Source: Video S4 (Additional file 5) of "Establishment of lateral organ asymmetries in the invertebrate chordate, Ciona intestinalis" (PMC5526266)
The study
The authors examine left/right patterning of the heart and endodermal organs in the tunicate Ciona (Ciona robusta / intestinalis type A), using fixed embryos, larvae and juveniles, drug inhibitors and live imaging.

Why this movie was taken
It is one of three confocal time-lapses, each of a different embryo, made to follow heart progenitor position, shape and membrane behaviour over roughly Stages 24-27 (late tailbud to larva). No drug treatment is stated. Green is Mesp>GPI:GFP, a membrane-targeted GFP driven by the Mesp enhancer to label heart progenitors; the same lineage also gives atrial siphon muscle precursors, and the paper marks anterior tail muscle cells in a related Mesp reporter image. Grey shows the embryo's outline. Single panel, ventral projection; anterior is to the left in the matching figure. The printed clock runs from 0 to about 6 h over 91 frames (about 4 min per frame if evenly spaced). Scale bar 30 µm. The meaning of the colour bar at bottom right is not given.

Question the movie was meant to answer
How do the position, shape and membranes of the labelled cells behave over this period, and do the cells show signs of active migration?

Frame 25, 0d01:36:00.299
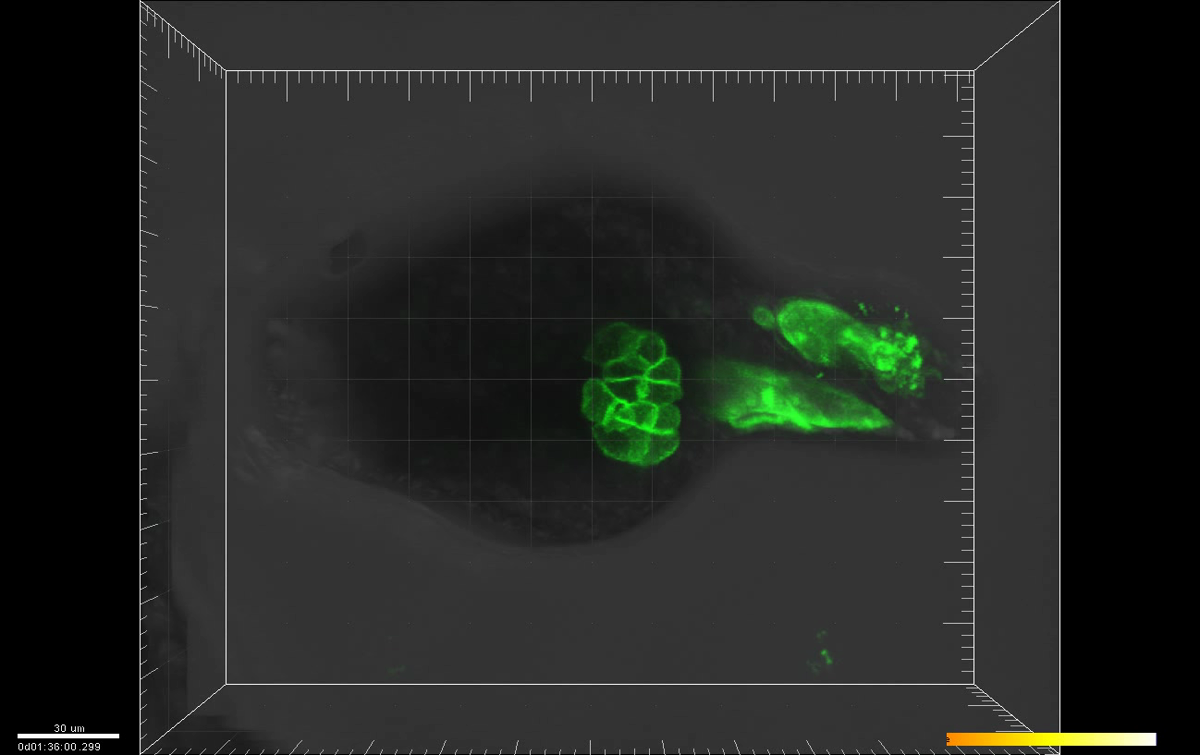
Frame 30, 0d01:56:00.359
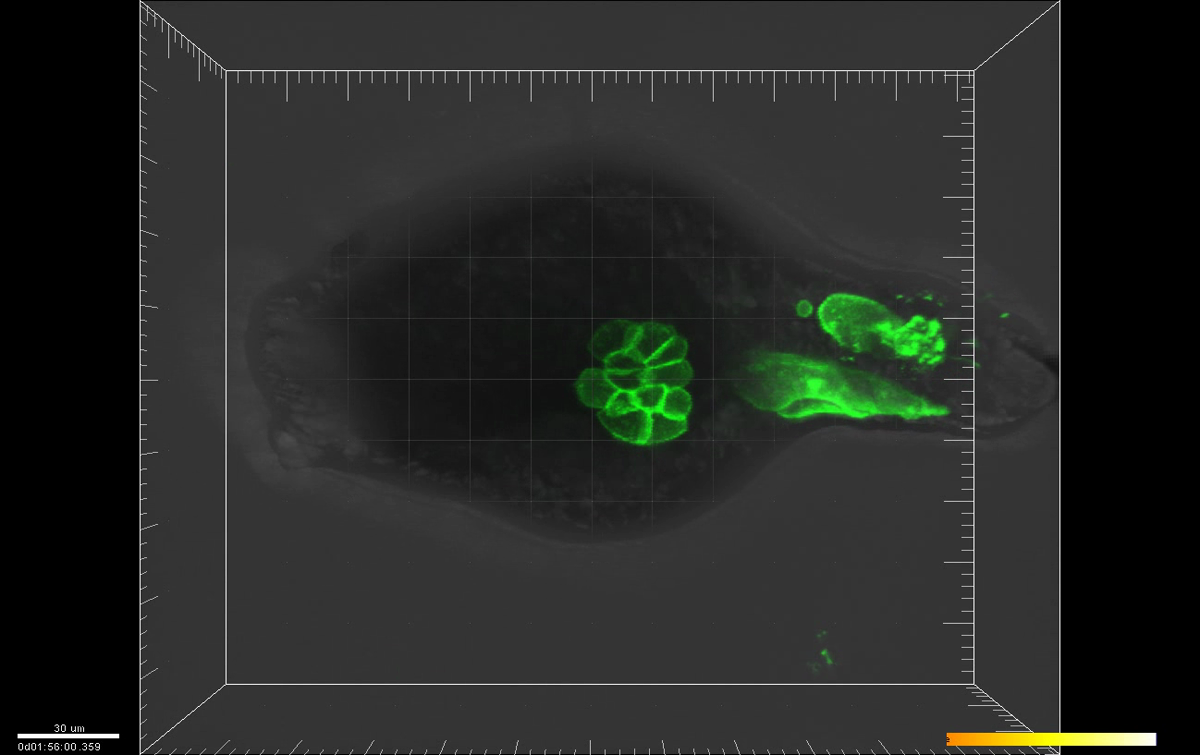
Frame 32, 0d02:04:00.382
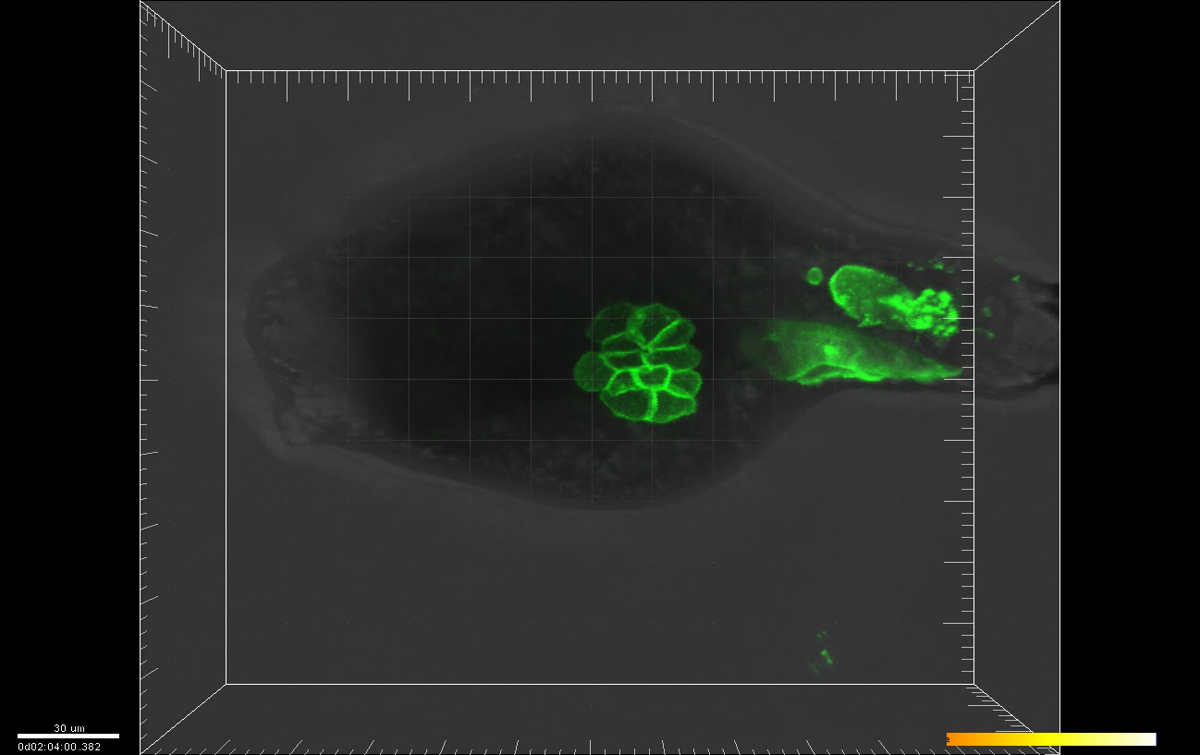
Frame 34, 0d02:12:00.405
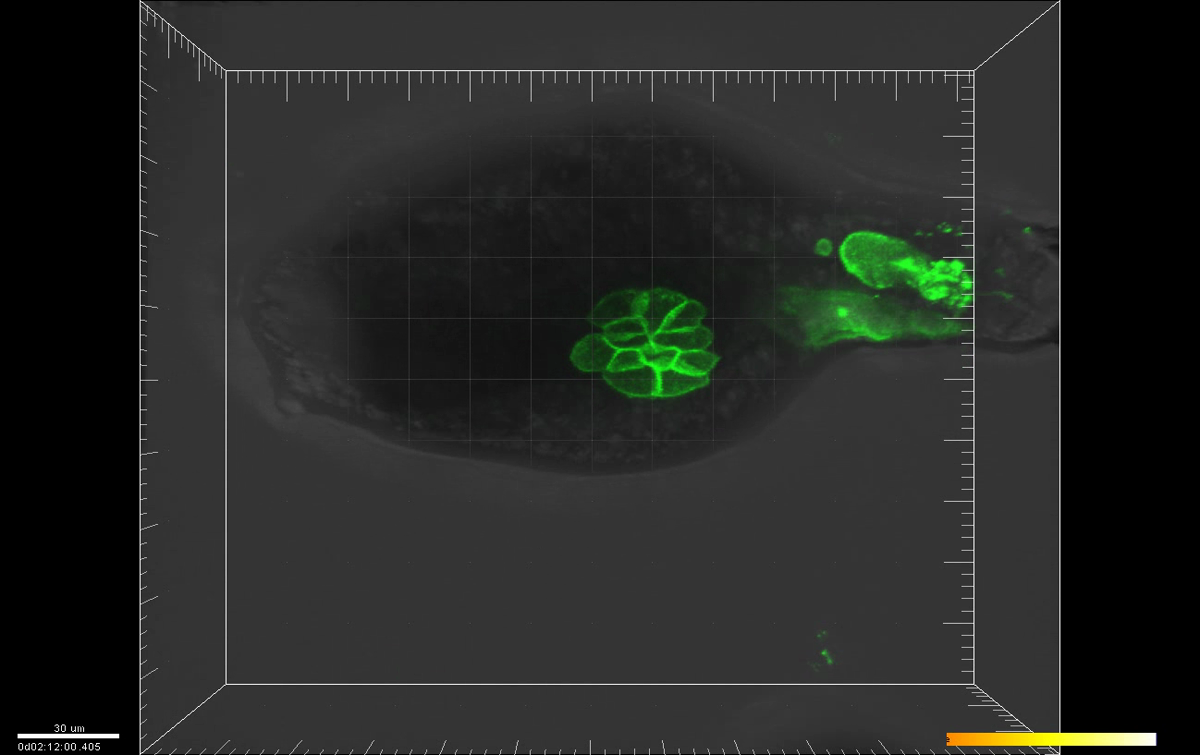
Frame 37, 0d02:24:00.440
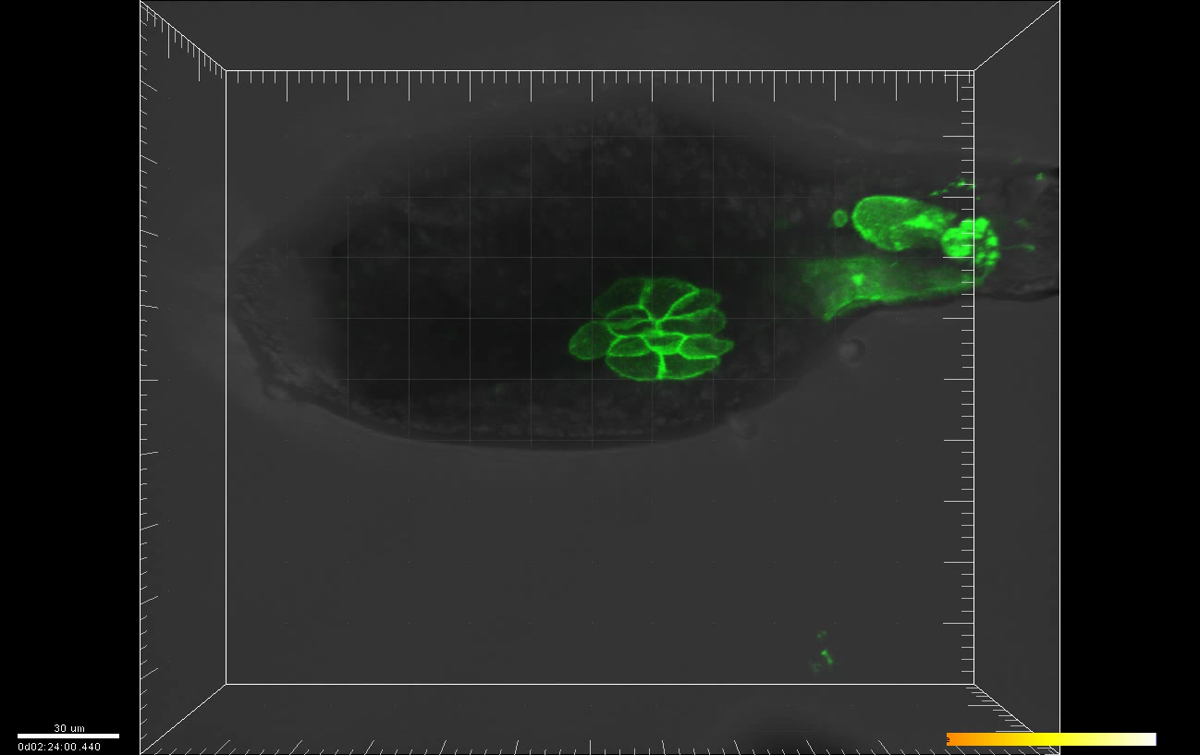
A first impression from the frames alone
Heart-lineage group turns from a transverse band into an axial one soon after the unequal divisions. Seen: just after the small inner daughters appear, the cluster is wider across the body than long (about 43 µm across). By 3:36 it is about 53-54 µm long and 30 µm wide, changing fastest around frames 30-37 as the trunk slims. The contacts become elongated along the body axis. From frame 43 to 55 the tail muscle keeps moving back while cluster length plateaus, so the group is not simply tied to body extension. Inference: stretch by the trunk, cell elongation and convergent-extension-like intercalation could all contribute. A roll about the long axis could exaggerate the narrowing but would not add length.

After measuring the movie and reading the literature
Heart precursors stretch as the trunk lengthens
In three of three filmed sea-squirt embryos the patch of future heart cells lengthens along the body while the whole trunk lengthens, and by eye the cells are drawn out rather than reshuffled, though what pulls or drives them was not tested.

Future heart and siphon-muscle cells of Ciona lie beneath the gut, just ahead of the tail. Here they begin as a band across the midline and, soon after the unequal divisions, become a group lying along the body: 31 µm long by 44 µm wide at frame 25, equal at frame 31, 54 by 31 µm at frame 43, with nearly constant projected area. The group lengthens in three of three embryos filmed. It narrows clearly in two; in S3 the narrowing is slight.

What must be said first is what could not be tested. There is no perturbation, no 3D stack and no embryo whose trunk stays round. Neighbour exchange was judged by eye, not counted. Tracking of adjoining tissue was inconclusive and, taken at face value, showed matching stretch in only one of three embryos.

Within those limits, cell shape seems to explain most of the change. The same outer cells and junctions are recognisable through the fast phase. One linear stretch improves the membrane match in all three embryos, from 0.23 to 0.62, 0.56 to 0.84 and 0.22 to 0.61, whereas quiet intervals beforehand need almost none. In the main embryo and S3 a residue remains, so stretch is uneven and some exchange in the crowded midline is possible.

The timing points to the body. The trunk turns from round to spindle-shaped over the same interval, a known transition around hatching. Trunk length grows 1.44, 1.72 and 1.63 fold, cluster length 1.92, 1.73 and 1.82 fold. The first reader argued that the cluster stops while the body goes on; against trunk length the gains over those frames are 5% and 9%, so that argument fails. The main embryo also tilts, probably exaggerating its narrowing.

Co-elongation is seen; a passive pull is inferred. The cluster lengthens more than the trunk in two embryos and runs ahead by about 15 minutes in two, but not in S3. Active elongation, or a locally faster-stretching rear trunk, therefore stays open.

The paper reports the sideways shift, absence of protrusions and a proposed passive process. Its Fig. 4 pictures the elongated cluster at Stage 27 without comment. I found no measurement of the stretch in passages read from this and four other opened papers. Cells elongated by an external pull during axis extension are described in Drosophila (abstract only). This is a modest, repeatable addition to the source, consistent with its view that these cells are carried by their surroundings, but not proof of it.

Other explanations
1. Convergent-extension-like intercalation as the main cause: about 0.12. For: midline cells overlap and cannot be resolved; linear-fit residue in main and S3; exchange was not counted. Against: outer cells keep their order by eye, and un-stretching restores the overall pattern.

2. Active elongation by the lineage, alongside the trunk: about 0.3. For: greater strain than the trunk in 2 of 3 and a lead in 2 of 3; pointed rear ends. Against: no lead in S3, no excess in S2; whole-trunk length may understate strain of the rear trunk.

3. Roll, pitch or projection as the main cause: about 0.05. For: a real tilt/roll in main at frames 32-37, which probably exaggerates its narrowing. Against: a roll about the long axis adds no length; S2 and S3 lengthen too. Pitch was not corrected.

4. Cell division as the main cause: about 0.05. Divisions precede the change in main (frames 22-25), but no division wave was seen in the fast phase.

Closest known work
Nearest opened: PMC5526266 (source, passages and Figs 1, 4, 5): same movies, lateral shift called passive; Fig. 4 already pictures the elongated shape. New here: the measurement, its timing against trunk length, and the stretch analysis.

PMC7578030 (opened in passages): Ciona trunk spherical at Stage 26, spindle-like at 27, longer and narrower head at 29. Same trunk change; no heart-lineage cell shape found.

PMC8718802 (opened in passages): related ascidian, elongated rectangular trunk at hatching; no lineage strain found.

PMC3849182 (opened in passages): fate decisions in this lineage; no shape strain found.

PMC10334666 (opened in passages): epidermal enzyme GH6-1; not relevant to the stretch.

Abstracts only: PMC8700272 and PMC6320373, earlier migration of this lineage between epidermis and endoderm; PMC4636290, Drosophila cells elongating under an extrinsic pull during axis extension, the same kind of idea.

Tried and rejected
A check returned nothing and was replaced. Trunk width at the cluster versus cluster length gave zero-lag rate correlations of 0.95 (S2), 0.86 (S3) but only 0.44 in main (best 0.65, cluster 12 min ahead). S2 before about 90 min was discarded because the mask merged with muscle. S3 after frame 86 was cut because another embryo merged with the trunk mask.

Texture tracking beside the cluster recovered a synthetic 1.08 stretch, but gave cumulative AP stretch of x1.18 (S2), x1.56 (S3), x1.11 (main), with correlations down to 0.35. S3 agrees with shared local strain; S2 and main go against it. It mixes depths and blur, so I treat it as inconclusive, but it does not support the reading in 2 of 3.

Accumulated affine steps gave AP 1.71-1.89, but their determinant drifts to 1.25-1.47, so direct fits are preferred. One quiet interval after the change in S3 (73-81) also fitted better with shear than with shift only (0.73 vs 0.57).

The first reader's plateau argument was rejected.

